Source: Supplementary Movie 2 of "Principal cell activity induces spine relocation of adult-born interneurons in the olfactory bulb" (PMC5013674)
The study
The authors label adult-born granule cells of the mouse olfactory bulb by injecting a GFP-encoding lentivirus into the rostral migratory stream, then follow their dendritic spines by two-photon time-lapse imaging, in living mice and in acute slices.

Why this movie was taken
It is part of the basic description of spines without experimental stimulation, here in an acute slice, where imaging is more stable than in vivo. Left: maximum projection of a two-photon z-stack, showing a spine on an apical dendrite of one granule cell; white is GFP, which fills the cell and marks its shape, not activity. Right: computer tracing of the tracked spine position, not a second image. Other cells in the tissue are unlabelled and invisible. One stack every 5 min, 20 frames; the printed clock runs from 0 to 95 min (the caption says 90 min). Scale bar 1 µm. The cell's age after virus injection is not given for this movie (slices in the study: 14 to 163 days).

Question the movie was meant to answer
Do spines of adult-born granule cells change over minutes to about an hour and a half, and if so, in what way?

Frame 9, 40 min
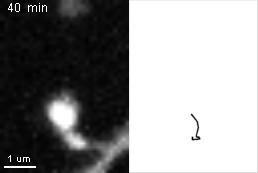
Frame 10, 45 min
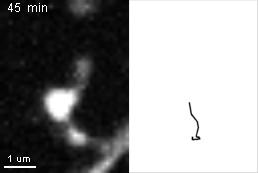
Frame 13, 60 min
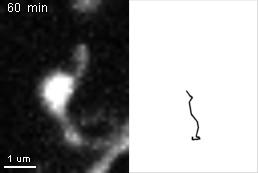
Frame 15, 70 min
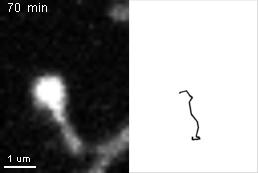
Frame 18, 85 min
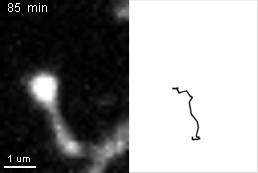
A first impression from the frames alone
The spine leaves a fixed elbow at the old head site, and the neck does not straighten. Seen: the neck at 0 min runs straight from the dendrite into the head. The head later travels at a steep angle to that axis. From 35 to 95 min the neck still runs to about the old head site and then bends sharply toward the new one, and this bend barely moves while the head advances more than 1 µm. Inference: a freely pulled neck should swing into line with the dendritic origin. A lasting corner suggests adhesion at the old site, possibly a synapse that was kept, or an unlabelled neurite around which the neck bends. The spine may then be extending from its first contact rather than simply leaving it, which would change what relocation means for connectivity. The notes treat this lobe mainly as leftover cytoplasm.

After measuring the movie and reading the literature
Relocating spine keeps a bent neck
When this one spine head moves about a micrometre sideways, its neck keeps a bend near the old head site instead of straightening, but the bend creeps slightly and whether anything holds it there was not and cannot be tested in this movie.

What cannot be tested comes first. Whether a synapse, adhesion or obstacle holds the bend needs a label at the elbow, electron microscopy or a laser cut, and the 3D shape needs the stacks. None is available. What follows is about shape, in one measured spine.

The spine starts as a bright head on a short, nearly horizontal neck. From about 30 min the head leaves at a steep angle, and a lobe left behind thins into neck. The neck keeps a corner near the old head site.

The corner is real. Tracing the neck in each frame gives an interior angle of about 131° at 40-50 min and 125° at 85-95 min, and the neck becomes no straighter (path over chord 1.13, then 1.16). The corner lies in the proximal half of the first head outline or at its junction with the neck, depending on where the trace ends.

'Barely moves' holds for part of the movie. Between the 40-50 and 60-75 min means the head moved 0.54 µm and the corner 0.13 µm. From 60-75 to 85-95 min they moved 0.27 and 0.23 µm. The late creep is just above the measuring error of about 0.15-0.2 µm and larger than dendrite jitter (0.065 µm). It runs outward, so it is not straightening. The lobe dims unevenly while the bend stays.

A bent neck is seen in 3 of 7 relocating spines viewed; the other four move along their axis, are ambiguous or have no visible neck. The position is less consistent: Fig. 3d turns at the old head site by eye, but in the in vivo movie the corner is about 1 µm from it, nearer the dendrite. That counts against a general rule that the first contact is kept.

The ordinary reading is that new neck is added behind a head growing in a new direction, while the old part stays where dense tissue leaves it. This is inference too, but it needs no special contact. A tether is not excluded.

The source paper pictures this bend in Fig. 1f and sketches an L-shaped neck in Supplementary Fig. 1b, without discussing it; its text counts elongation and orientation change. Hippocampal heads also relocate to a filopodium tip, and one spine there kept its place while its filopodium touched another bouton. What is new is a measurement on one spine. Verdict: a true, mostly ordinary shape; its cause is open.

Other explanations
1) Retained adhesion or synapse at the old site (about 12%). For: elbow 0.13 µm against head 0.54 µm at 40-75 min; bright lobe until about 60 min, partly back at 85; Fig. 3d by eye. Against: the bend in Movie 1 is not at the old head site; the lobe fades while the bend remains; late creep (marginal). Needed tests, none possible here: PSD-95 or mitral membrane label at the elbow, EM, laser cut. Fig. 3e shows synaptophysin only at a relocated head, in a different spine, and does not test an old site. 2) Unlabelled neurite or other obstacle (about 12%). For: lasting corner; Movie 1 corner away from the old site. Against: nothing direct; invisible. Outward creep neither supports nor excludes it. 3) Projection or drift makes or exaggerates the bend (about 5%). For: projection only, dendrite shift at 0-35 min. Against: both limbs resolved in plane for many frames. Needed test: the 3D stacks, not available. 4) Separate branch at the corner (about 1%): the head-to-lobe separation at 30-40 min is continuous.

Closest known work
Nearest: PMC5013674 (opened, source), which pictures and sketches the bent neck. New beyond it: only the measurement in one spine that the bend persists and hardly moves at first. PMC5964317, Weinhard 2018 (opened): hippocampal spine heads relocate from the original site to the filopodium tip (5 of 21); in one shown case the spine keeps its original place while its filopodium contacts another bouton, in another it relocates. Same sequence and same keep-or-switch question; neck bend not treated in the passages read. PMC3656002 (opened): spine head protrusions with additional synaptic contacts, no relocation corner. PMC9895827, review (opened): secondary contacts by protrusions. PMC3197663 (opened): multisynaptic boutons, more distant. PMC556130, Richards 2005: not available, known only through checks. Searches for bent or tethered necks found no direct match, titles and abstracts of open papers only.

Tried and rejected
Line-intersection of the two limbs: proximal fit unstable beside the dendrite, and the corner falls outside the neck in some frames. Taken at face value it went against a stable bend (angle 137-163° at 45-50 min to 86-118° at 85-95, elbow y slope 0.55 µm per 50 min); it also shows no straightening. Outer contour corner: too noisy (x 55-70). A check elbows before 35 min are invalid, since the path ends on the dendrite. Movie 1 traces before 130 min unreliable. Single-frame 75-to-95 min contrast replaced by group means because it overstated the late slide. Head volume not judged because of saturation. Angles were not measured on figure panels (low resolution).

